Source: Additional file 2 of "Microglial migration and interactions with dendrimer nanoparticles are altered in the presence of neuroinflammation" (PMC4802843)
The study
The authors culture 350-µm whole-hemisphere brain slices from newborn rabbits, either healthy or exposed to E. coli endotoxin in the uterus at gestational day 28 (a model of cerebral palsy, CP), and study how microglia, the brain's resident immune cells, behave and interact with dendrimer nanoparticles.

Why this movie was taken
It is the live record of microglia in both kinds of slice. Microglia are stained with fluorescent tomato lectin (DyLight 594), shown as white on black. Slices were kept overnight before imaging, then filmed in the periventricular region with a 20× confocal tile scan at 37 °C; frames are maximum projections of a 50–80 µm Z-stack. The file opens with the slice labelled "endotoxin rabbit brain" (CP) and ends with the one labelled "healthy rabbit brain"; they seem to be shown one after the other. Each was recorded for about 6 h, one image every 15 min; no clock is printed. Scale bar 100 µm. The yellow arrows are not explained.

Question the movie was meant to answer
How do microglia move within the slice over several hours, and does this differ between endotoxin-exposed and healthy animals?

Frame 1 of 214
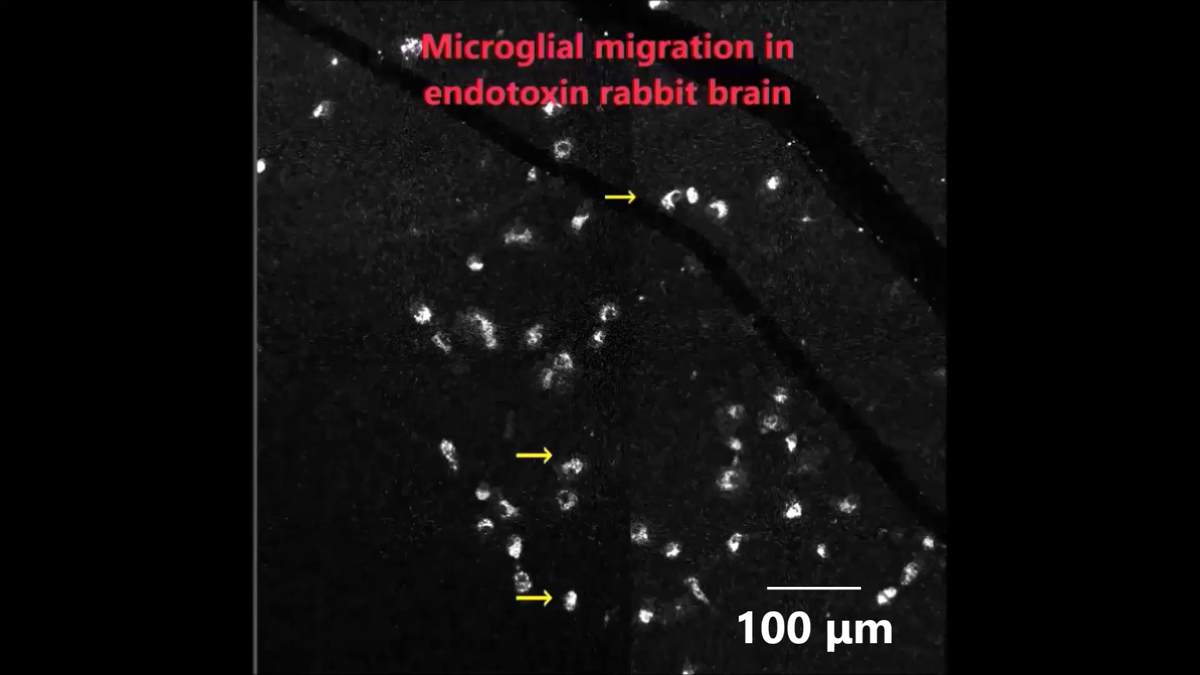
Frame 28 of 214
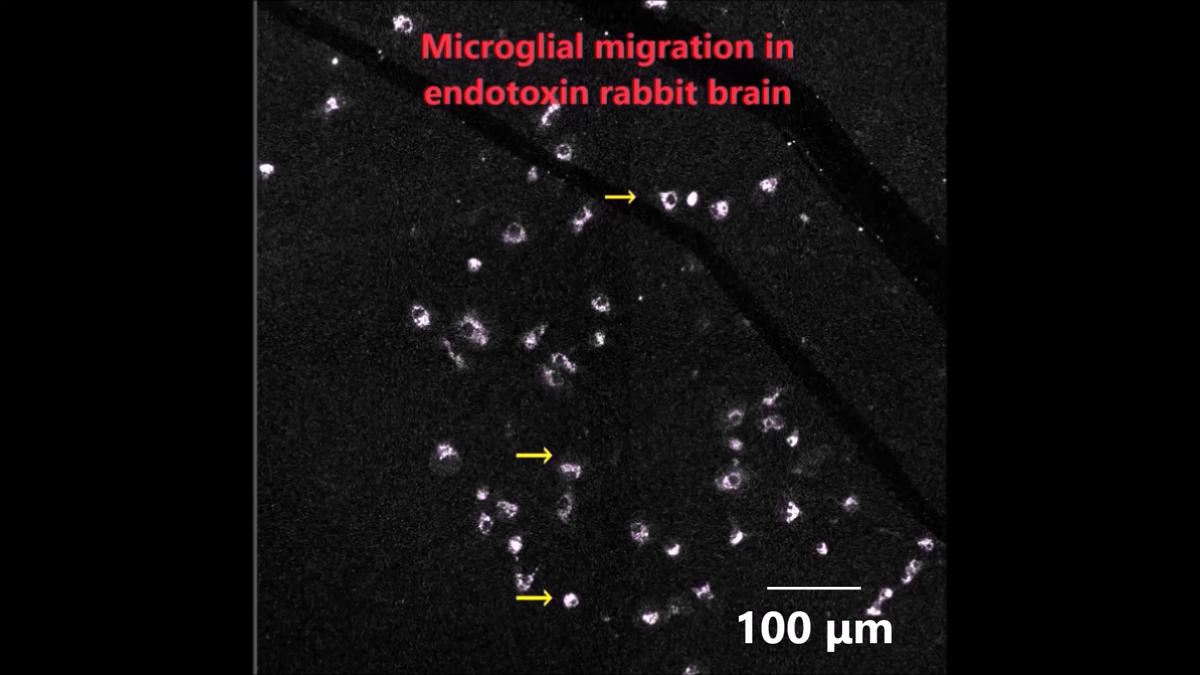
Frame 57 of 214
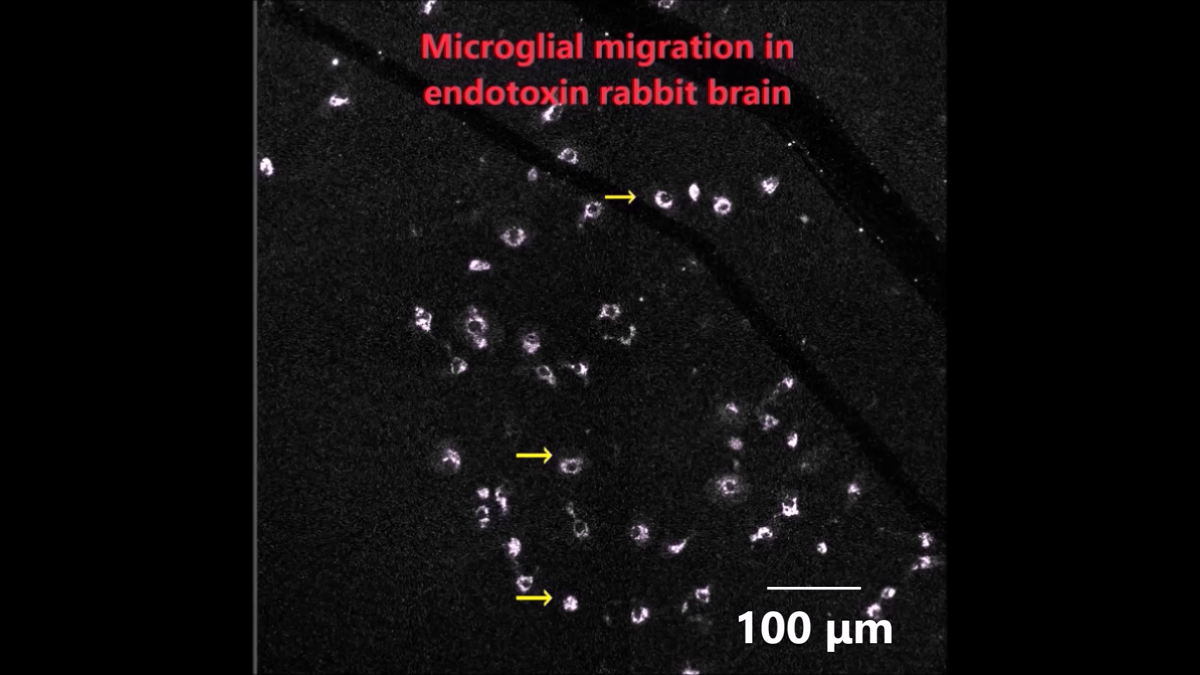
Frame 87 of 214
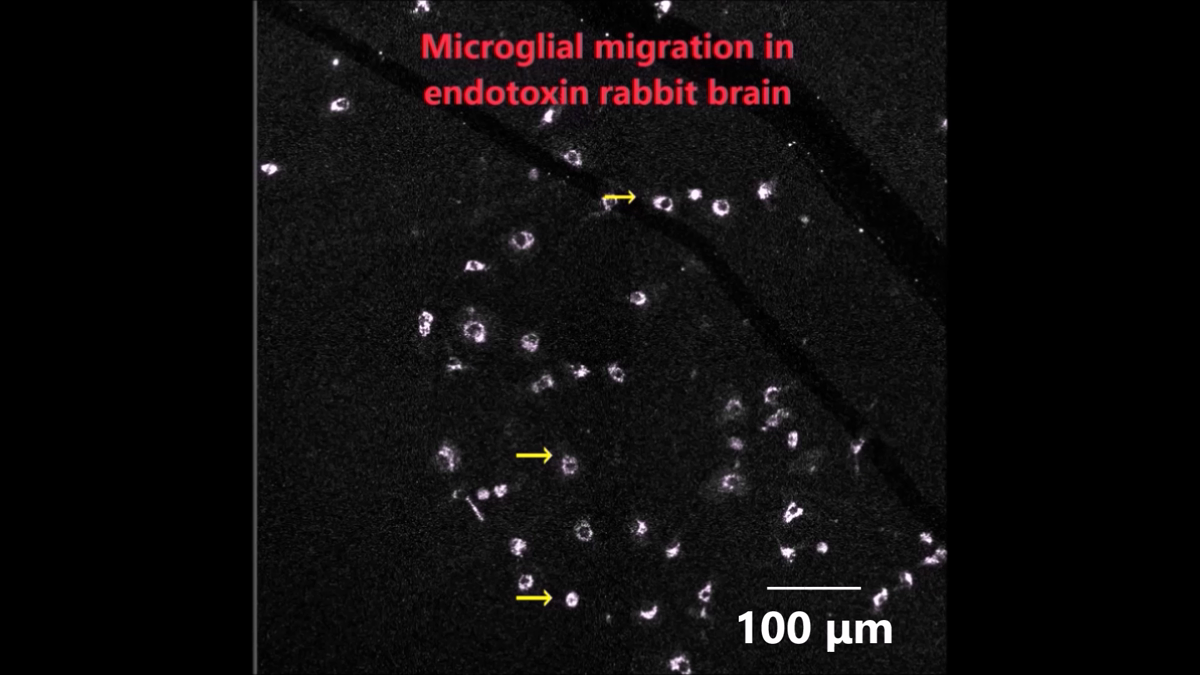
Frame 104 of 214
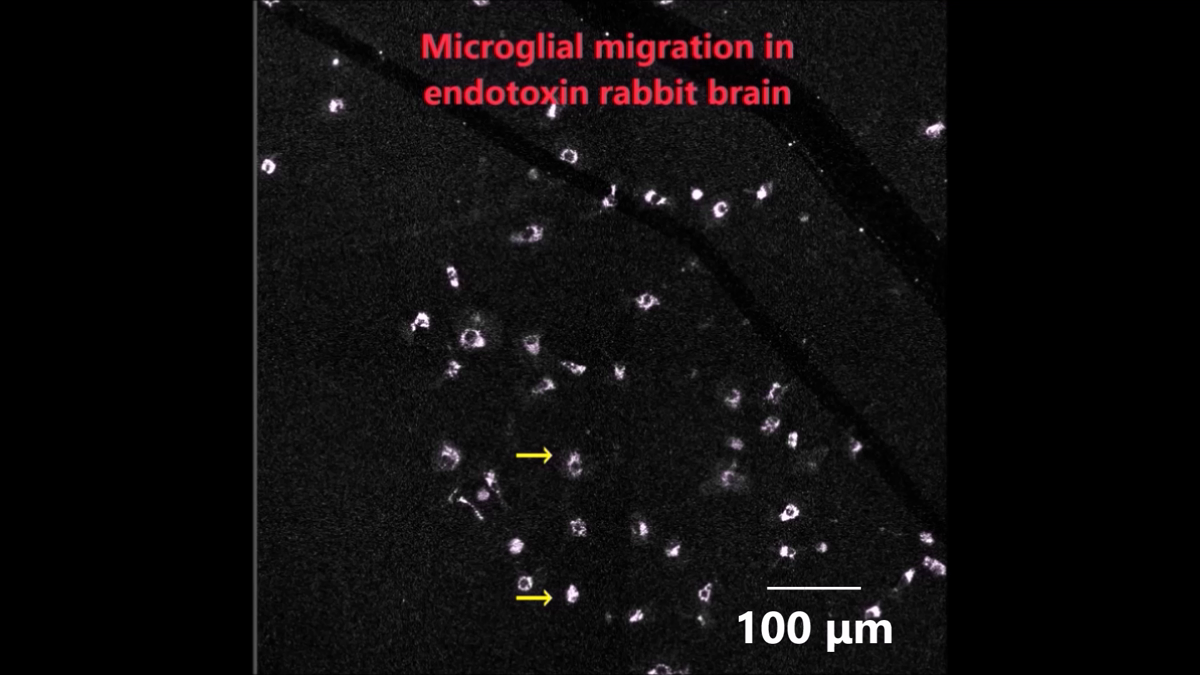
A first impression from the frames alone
Microglia with a diffuse halo are the ones that stay put in both slices. In the frames, about three cells per slice have a soft lectin halo much wider than the soma. They keep almost the same position for the whole recording while sharper neighbours crawl. Inference: the halo could be an arbor of unresolved fine processes, meaning a surveying non-migratory state. Alternatively, these cells lie deep or out of focus, so motility would depend on distance from the cut surface. Either reading would reveal two subpopulations hidden by a mean speed.

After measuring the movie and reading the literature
Haloed microglia stay put, but so do most
In two newborn rabbit brain slices, 8 of 9 microglia with a faint surrounding disc stayed within 20 micrometres of their start for about six hours, but so did 46 of 75 microglia without one, so the disc does not define the stationary cells, although it may be rare among the fastest ones.

The claim is that microglia with a diffuse halo are the ones that stay put. Three tests it needs, depth per cell, a process stain and a second movie, cannot be run on this file.

The halos themselves are real. Each slice has about 24 true time points, and faint discs, mostly 38-53 um across, surround six endotoxin-slice and three healthy-slice cells. The measure recovers a synthetic disc.

Haloed cells do stay near: 8 of 9 within 20 um, 6 of 6 for those named by the reader. But 46 of 75 cells without a visible halo do so too, median maximum displacement is 13.0 against 13.6 um, and 46 of the 54 stationary cells have no halo. The halo therefore does not define the stationary cells.

One set of results speaks against dismissing the link altogether. None of 9 haloed cells moved more than 10 um in 2 h, against 26 of 75 others (one-sided p=0.03), and mean 2-h displacement is lower, 7.1 against 9.7 um, with an interval excluding zero. Other cut-offs give p=0.06-0.32, and within-slice permutation of mean displacement gives 0.16. The sets were picked by eye, partly because they were still, and time-averaged images favour still cells. The automatic score, free of that choice, goes the other way in the endotoxin slice (rho +0.34; 4 of 16 haloed cells fast against 4 of 29) and only trends in favour in the healthy slice (rho -0.28; 0 of 4 against 6 of 35). A weak link is possible, perhaps one chance in three.

What the halo is remains untested. Bright cells without any halo argue against glow from every soma, and in 1 of 7 measured cells the body moves inside a nearly fixed footprint; in two others the footprint follows the body. Haloed somata are softer-edged than brightness-matched neighbours (p=0.0016), which suits depth or scattering, as does the wide pinhole. Sharpness did not predict movement (rho 0.17, p=0.27). Flicker did not reveal processes. Fine arbor, spread skirt, blur and a second cell all remain open.

The source never mentions halos but already separates active from restrictive cells at 20 um. Quiescent ramified and migratory amoeboid microglia are described in PMC3441342, whereas PMC13365027 finds mobile ramified cells. Only the halo as a live marker would be new, and these two slices do not establish it.

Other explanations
1. Depth, scattering or defocus, about 35% for the halo. For: softer somata (0.244-0.278 against matched median 0.286, 9 against 36 cells), wide pinhole, 50-80 um projection. Against: off-centre, nearly fixed footprint in CP 8. The skirt itself could lower the index. The indirect test that depth sets motility came out negative (sharpness against 2-h displacement rho 0.17, p=0.27, 45 cells), but sharpness is a crude proxy.

2. Fine arbor of a surveying, non-migratory cell (one of the two cell-associated forms), about 30%. For: spotted, spiky outline in healthy 22 and 29; Iba1 processes in fixed healthy tissue; no haloed cell is fast (0 of 9). Against: flicker test inconclusive. CP halo variance 32-40 lies above a static-looking patch (19.7) but near background at equal mean (27-34); healthy halo variance 15-25 is not above its background (19-24).

3. Flat spread cell at the lysine-coated glass or cut face (the other cell-associated form), about 20%. For: plate-like discs, one coreless plate at CP (548,460). Against: softer somata; no z.

4. Signal from a second cell above or below, about 15%. Suits off-centre discs; untested.

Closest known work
Nearest opened: PMC3441342 (passages), developing rat corpus callosum: amoeboid microglia described as migratory, ramified as quiescent. Same idea; transcriptomics, no tracking, no halo. 

PMC4802843 (source, opened): same cells, active and restrictive classes; no halo.

PMC13365027 (opened, passages): mouse acute slices, confined and highly mobile clusters; mobile aged cells stay ramified, so shape need not predict motion.

PMC3082564 (opened, passages): lectin-labelled, ramified microglia of rat hippocampal slices moving as whole cells.

PMC7982483 (opened, passages): live-imaging review; preparation alters shape and motility.

PMC12782555 (abstract only): mobile reactive microglia in prion slices.

What would be left as new is only a diffuse lectin halo as a live marker of non-crawling newborn microglia; not found in these searches, and not established here.

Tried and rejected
First halo score from co-moving median crops included text, specks and neighbours; replaced by a per-frame annulus with neighbours masked, still imperfect in crowds (CP 20, 32). Named cells were therefore also tested as sets. First-third footprints of CP 18 and 37 merged with neighbours and were not used. Flicker as a test for moving processes was inconclusive. My first reading, that displacement simply does not differ, was too strong: medians match but the fast tail and mean differ. Automatic tracks may swap in crowded areas and include some short ones; cells over 20 um were 16 of 45 (CP) and 14 of 39 (healthy), which is one slice each and no test of the paper's comparison.

